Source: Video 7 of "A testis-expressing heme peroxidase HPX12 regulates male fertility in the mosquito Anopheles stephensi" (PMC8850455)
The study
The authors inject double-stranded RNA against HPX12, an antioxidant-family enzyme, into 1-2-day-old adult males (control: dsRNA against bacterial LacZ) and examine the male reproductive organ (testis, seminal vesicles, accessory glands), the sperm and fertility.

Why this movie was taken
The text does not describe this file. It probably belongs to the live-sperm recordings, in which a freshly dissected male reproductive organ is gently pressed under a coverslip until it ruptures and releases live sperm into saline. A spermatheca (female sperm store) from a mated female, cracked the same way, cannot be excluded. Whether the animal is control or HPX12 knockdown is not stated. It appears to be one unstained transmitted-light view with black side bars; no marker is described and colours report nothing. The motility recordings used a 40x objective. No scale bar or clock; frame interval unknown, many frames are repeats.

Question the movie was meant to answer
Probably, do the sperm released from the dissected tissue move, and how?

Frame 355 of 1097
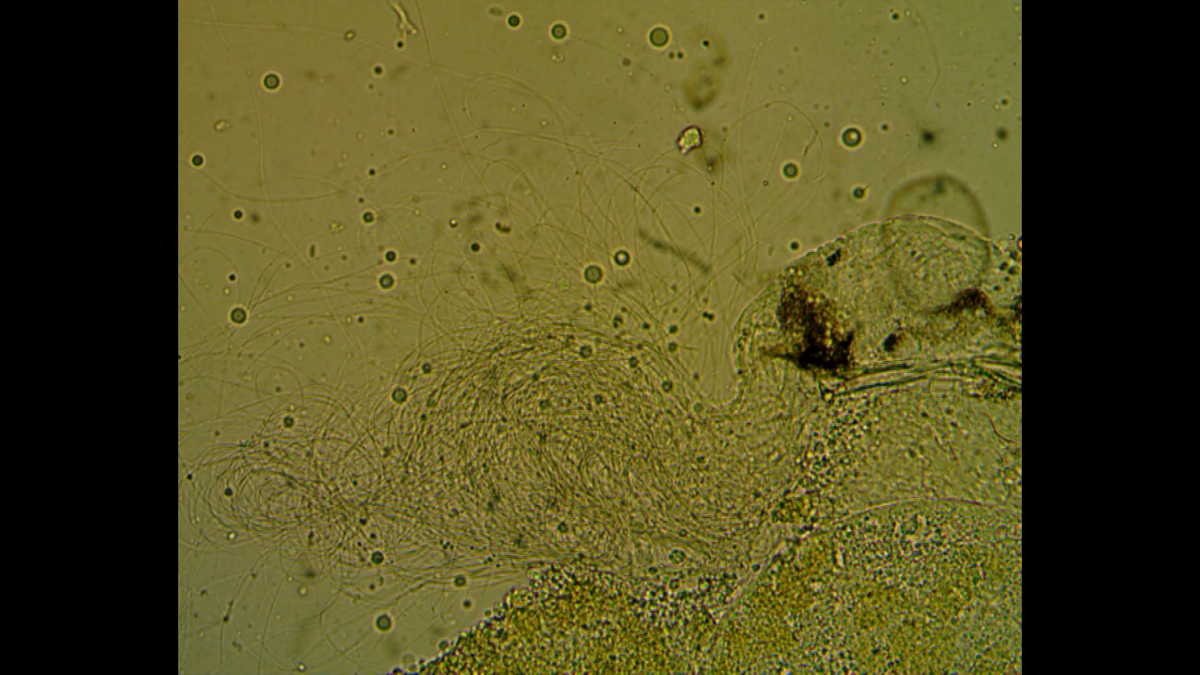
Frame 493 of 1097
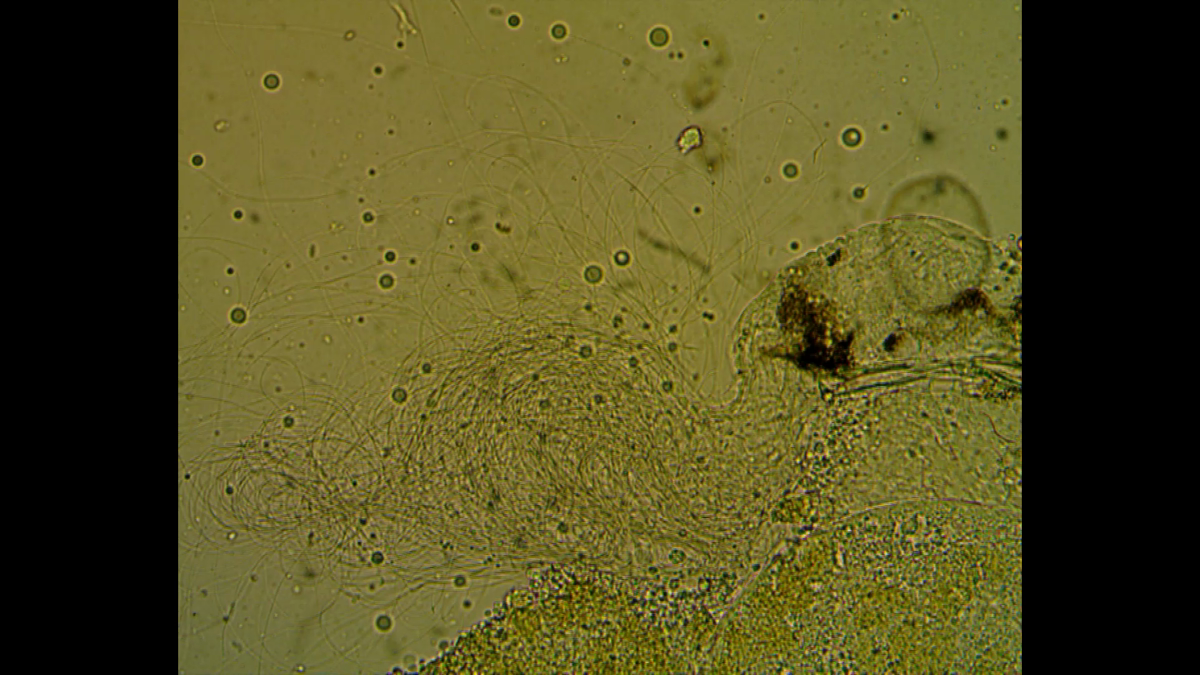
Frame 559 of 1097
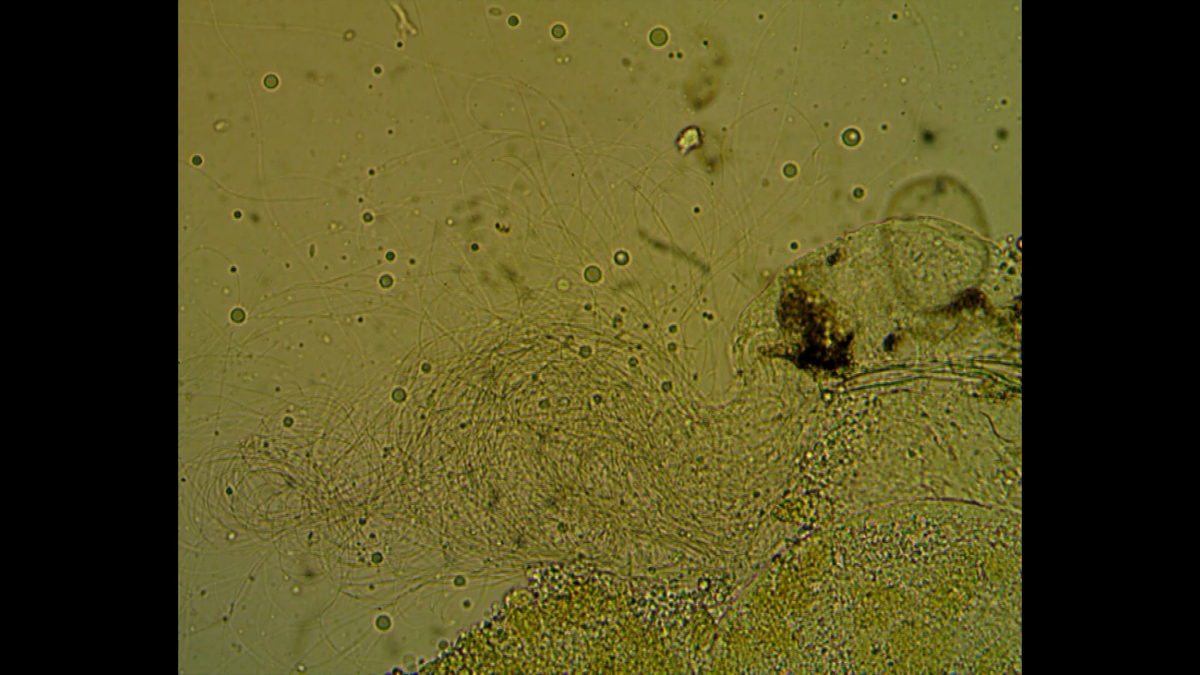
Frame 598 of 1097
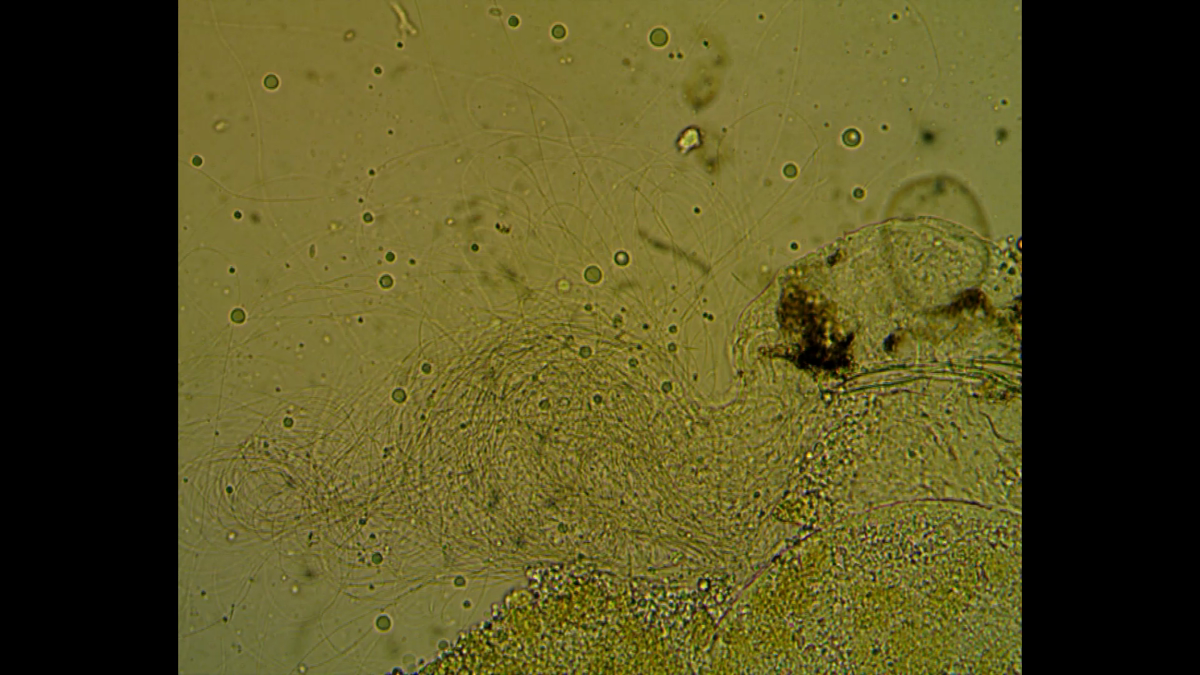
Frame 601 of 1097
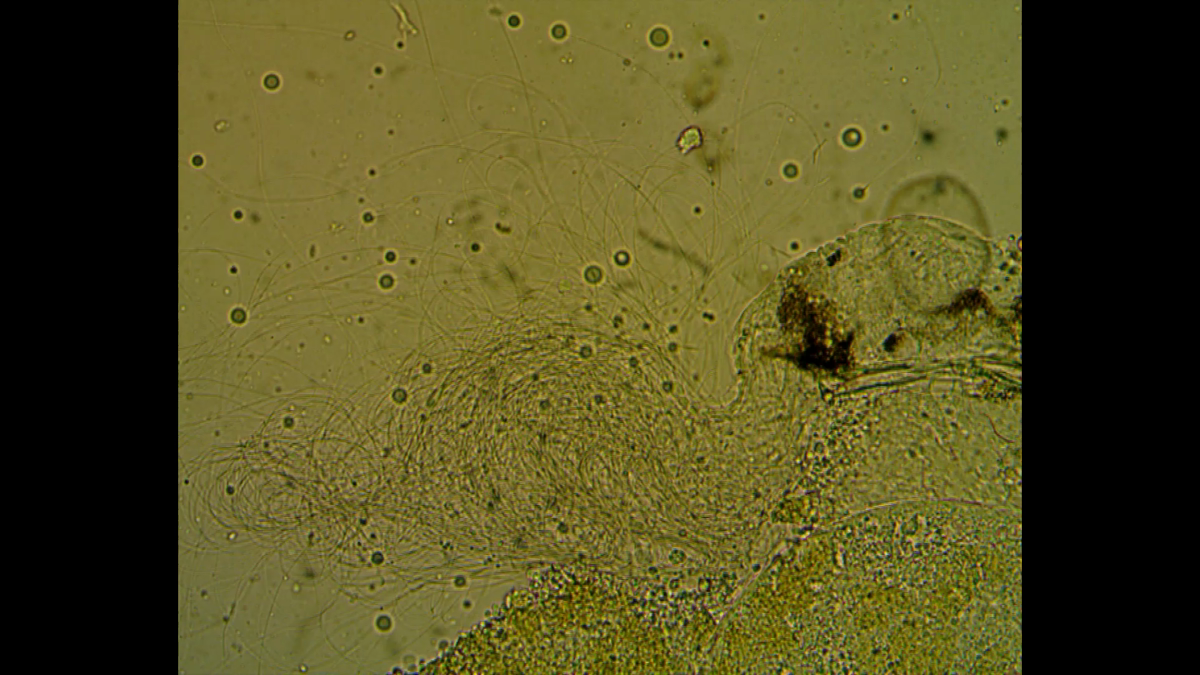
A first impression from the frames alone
One sperm leaves a stationary mass, led by a thick dark end and trailing a thin tail. Seen (notes): a short, thick, dark segment emerges from the crown and travels lengthwise at a fairly steady pace over nearly a third of the view, while droplets beside its path stay put. Established: mosquito sperm swim by axonemal bending and can be quiescent until activated. Inference: this cell swims by its own flagellum and the dark part is the head. A single mover among very many still cells suggests uneven activation, or that entanglement hides cells able to swim. No wave is resolved along the tail.

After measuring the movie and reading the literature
One mosquito sperm glides head-first from still mass
In one recording of a crushed mosquito reproductive organ, one sperm-like cell moved head-first out of a tangle to the edge of the view; it probably swam, but the beating tail was not seen and a fibre that may be its tail still reached back to the tangle later.

The decisive tests are missing: no flagellar wave can be resolved at this frame rate, nothing labels the head, and no inhibitor was used. What follows concerns one event in one of six movies viewed.

The movement is real. Only every sixth frame is new. A dark rod about 20 px long appears at the crown by frame 361 and reaches the top edge at 487-493, a path of about 384 px, with a thin line behind it. Fixed droplets and debris shift by 0.4 px or less and the field by 0.05 px or less, so neither stage drift nor a general stream explains it. The track is guided by my own picks and weak at frames 439-481; a blind linker recovered its middle part.

Speed is roughly constant from 385 to 493 (2.4 px per file frame), after a faster and less certain start, and slows mildly. Recoil should die away faster, and neighbours do not travel along. Active swimming is the best reading, about 0.75; elastic release keeps about 0.2.

Two parts of the first reading go too far. The cell is not shown to leave the mass: by eye, a fibre on its course still joins the top edge and crown at 541-889. Whether this is its tail is uncertain, because the view is refocused at 547-601 and an automatic readout did not confirm the line. And the mass is not fully still; many fibres shift sideways. Uneven activation is untested, as is entanglement.

No second case was confirmed in 5 other movies, Videos 1, 5, 6, 8 and 9. Stage moves and particle clouds make this a weak test, and Videos 2, 3, 4 and 10 were not opened.

The source paper covers the general phenomenon: Fig 3C labels motile control and immotile silenced sperm, and Fig 3D plots mean speed. Its supplement lists alternating control and silenced films, which in file order would make this control replicate 4; Video 9, which would be control replicate 5, matches the Fig 3C control panel. Sperm bundles with at least one motile cell are a recognised scoring category (PMC2605757), and quiescence before activation is established (PMC9934393). A motile sperm in a probable control movie is expected. The only less ordinary element, a swimmer held by its own tail, is one unproven case. Interest is low.

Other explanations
(1) Passive elastic release or extrusion of a coiled fibre. For: fast start, slowing, possible retained tail. Against: 108 file frames at nearly constant speed and no parallel movement of the references. About 0.2. (2) Local fluid stream: references shift 0.4 px or less and a free particle near the path only jitters. About 0.03. (3) Stage drift or compression artefact: registration 0.05 px or less, and the rod changes position between most genuine frames. Under 0.02. Separate doubts, not exclusive of the above: two cells confused at the crossing at 373-385, where 81 px are covered in two intervals, about 0.2 (the 385-493 run would stand); a different fibre, not this cell's tail, bridges the gap after 600, about 0.3 (refocus at 547-601, failed automatic readout).

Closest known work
Nearest: PMC8850455 (source, opened in part): motile control sperm in the same preparation, group means; same phenomenon, this individual event not described. PMC2605757 (opened, passages): An. gambiae and An. stephensi sperm length; sperm bundles from spermathecae scored 'motile if at least one motile sperm was observed', so few movers in a still bundle is a recognised scoring situation; other tissue, no tracking. PMC9934393 (opened, passages): Culex sperm proteome; sperm usually quiescent until activated. PMC12217529 (abstract opening only): Ae. aegypti sperm structure. Six searches gave nothing closer. Left as new: only the unproven possibility that the cell was held by its own tail.

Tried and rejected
Automatic linking of elongated dark movers: longest track is the known event (13 points, 316 px net, frames 337-433, mislinked at its start); the other 33 include obvious chance links along fibres, so it cannot count movers. In other movies it gave 28 (Video 1), 1 (Video 5), 7 (Video 6) and 3 (Video 8) tracks. The Video 6 tracks printed share the same frames (559-595, near a stage move); the single Video 5 track (130-184, 320 px net) hops 60-90 px between detections and was not checked by eye. None counted as a repeat. The first attempt, including Video 9, returned no output. Automatic line readout after exit failed and did not support tail persistence. Absolute speed not given: no scale or clock, so no comparison with Fig 3D. Correction to my first draft: the movies opened are Videos 1, 5, 6, 8, 9, not 1, 2, 5, 6, 8.

